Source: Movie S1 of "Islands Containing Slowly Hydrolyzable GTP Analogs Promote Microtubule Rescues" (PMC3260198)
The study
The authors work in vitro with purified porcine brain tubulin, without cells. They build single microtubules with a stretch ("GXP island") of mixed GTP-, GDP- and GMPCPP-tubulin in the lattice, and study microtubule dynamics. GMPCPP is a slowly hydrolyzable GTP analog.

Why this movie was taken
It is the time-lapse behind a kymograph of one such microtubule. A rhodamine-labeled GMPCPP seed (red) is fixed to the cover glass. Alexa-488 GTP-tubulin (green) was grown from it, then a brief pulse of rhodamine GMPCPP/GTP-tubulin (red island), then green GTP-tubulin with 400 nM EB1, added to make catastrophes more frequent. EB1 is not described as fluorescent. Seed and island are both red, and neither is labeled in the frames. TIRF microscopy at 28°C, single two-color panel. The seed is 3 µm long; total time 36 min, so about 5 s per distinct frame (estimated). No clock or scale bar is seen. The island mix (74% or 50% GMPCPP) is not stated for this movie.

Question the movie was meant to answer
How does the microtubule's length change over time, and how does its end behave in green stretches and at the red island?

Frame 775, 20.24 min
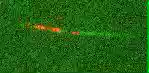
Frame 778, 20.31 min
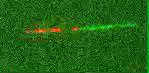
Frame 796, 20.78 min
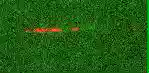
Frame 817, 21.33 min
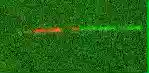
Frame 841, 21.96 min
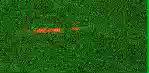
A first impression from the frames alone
The island stops two catastrophes but is lost in the third after a hold of about 10 s at most. Seen: the end became bare at the island near 6.0 and 13.5 min and regrew each time. In the third catastrophe the bare island was visible at 23.14 and 23.22 min, but island and inner segment were gone by 23.29 and never returned. About 2 µm lost in about 5 s fits normal shrinkage after a short hold. Inference: the island may act as a timed barrier, with a new cap racing against release of the remaining stable protofilaments. Alternatives are breakage at the strongly bleached, perhaps photodamaged, inner segment, or erosion by earlier encounters.

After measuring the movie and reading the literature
A rescue island works twice, then disassembles
A stabilised patch in one microtubule stopped shrinkage in two of three encounters, but the third time it held for only a few seconds and was lost, apparently from its tip, which is the example the authors themselves chose to show in their Figure 1B.

Whether the island left whole or shortened from its tip cannot be tested in the decoded frames: 890 and 891 were not decoded, and the island is full width at 889 and gone at 892. That point rests on the authors' published kymograph.

A microtubule that has lost its stabilising cap shrinks until something stops it. Here a short red patch containing slowly hydrolysable GMPCPP-tubulin did so in 2 of 3 encounters on one microtubule. The third loss is real: the island's red signal is above background in every decoded frame up to 889 (23.22 min), drops from 45 to 1 at 892 while the seed is unchanged, and never returns. The green end reached it just before, between frames 886 and 889. In encounters 1 and 2 regrowth became detectable after about 19 s and 28 s, waits that include detection lag.

In the bottom inset of Fig. 1B the island stays full width for about three rows after the green is gone, then recedes from its outer edge over about three rows while its inner edge stays put. That points to depolymerization from the tip, at roughly 0.08-0.13 µm/s, within the paper's island range (median 0.16) and slower than its extensions (0.49). So the reader's "normal shrinkage" does not fit the island part. The rate is rough, because the figure's time bar and the stated 36 min differ about 1.5-1.7 fold.

One measurement goes the other way. In frame 895, 4.7-9 s after the loss, a red blob with integrated intensity close to the island's lies near the bottom edge, the 4th brightest such maximum of 460 frames. Similar blobs appear when nothing detaches, so I keep breakage at about 8%.

"Stops two catastrophes" is slightly too clean: the authors show that encounter 2 removed part of the island. My fits shift by about 0.1 µm or less in both encounters and cannot separate them, so they do not establish erosion. Total loss is common anyway: 7 of 30 encounters for islands of this size at 74% GMPCPP, though this movie's mix is not stated.

The timed-barrier mechanism is untested here. The event itself is not new: Fig. 1B uses these three encounters as its three outcome classes, and the text proposes a capped-protofilament threshold. Later papers treat slowing by GMPCPP content and the lifetime of GTP islands. What remains is whether failure becomes likelier with each encounter, which one island cannot answer.

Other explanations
1. Breakage, with the island leaving whole. For: it goes between adjacent decoded frames, and a diffuse red blob lies near the bottom edge in frame 895, 4.7-9 s later. That blob is the 4th brightest off-axis maximum of 460 frames and its integrated red (2710) is close to the island's at 889 (3452), so it is an awkward coincidence. Against: stepwise recession with a fixed inner edge in the authors' kymograph; similar blobs at frames 1051, 1330, 307 and 214, when nothing detaches. Late breakage of a last remnant is not excluded. About 8%.

2. Bending out of the TIRF field. For: the tail flickers. Against: island above background in every earlier decoded frame, no return, seed regrew from its own edge. Under 1%.

3. Bleaching of the island. Against: 45 to 1 in one decoded interval while the seed stays at 111-114. Excluded.

4. Erosion by earlier encounters made the third fail. For: encounter 2 trimmed the island in the authors' inset, and rescue probability rises with length. Against: trim about 0.1-0.2 µm; shallow dependence (0.73 at 0.25 µm, 0.77 at 0.75 µm, overlapping intervals); my fits cannot tell event 1 from 2. Possible contributor, about 20%, compatible with the main explanation.

5. Photodamage of the lattice. Not testable: no light-dose control.

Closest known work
- PMC3260198 (source paper, opened and read): the same event on the same microtubule. Left over: a rough hold time for one event, and the untested question of encounter number.
- PMC7423891 (Bollinger 2020, passages opened): depolymerization slows exponentially with GMPCPP fraction above about 20%, with blunt ends in simulation. Same slowing; no repeat encounters in the passages read.
- PMC13229199 (Szczesna 2026, passages opened): size and lifetime of spastin-made GTP islands set rescue frequency. Same idea that persistence matters; different islands.
- PMC7280784 (CLASP lattice repair, abstract only): repair islands and rescues; island failure not mentioned in the abstract.

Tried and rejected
- Detached island as the frame-895 blob: comparable blobs occur in unrelated frames and the inset shows tip-first shortening, but its timing and intensity count against my reading and keep breakage at about 8%.
- First search for detached red objects was unusable because the mask caught the seed; redone in a check. Even then one listed maximum (frame 544) is the tilted microtubule itself at the mask edge.
- Per-frame island-edge fits often failed (amplitude at bound, huge errors), so windowed averages were used.
- Timing the inner segment's loss from green: too bleached.
- "About 2 µm lost in about 5 s fits normal shrinkage": the island part alone took about 3 kymograph rows, slower than the paper's extension median.
- Raw video and frames 890-891: not available in the sandbox.

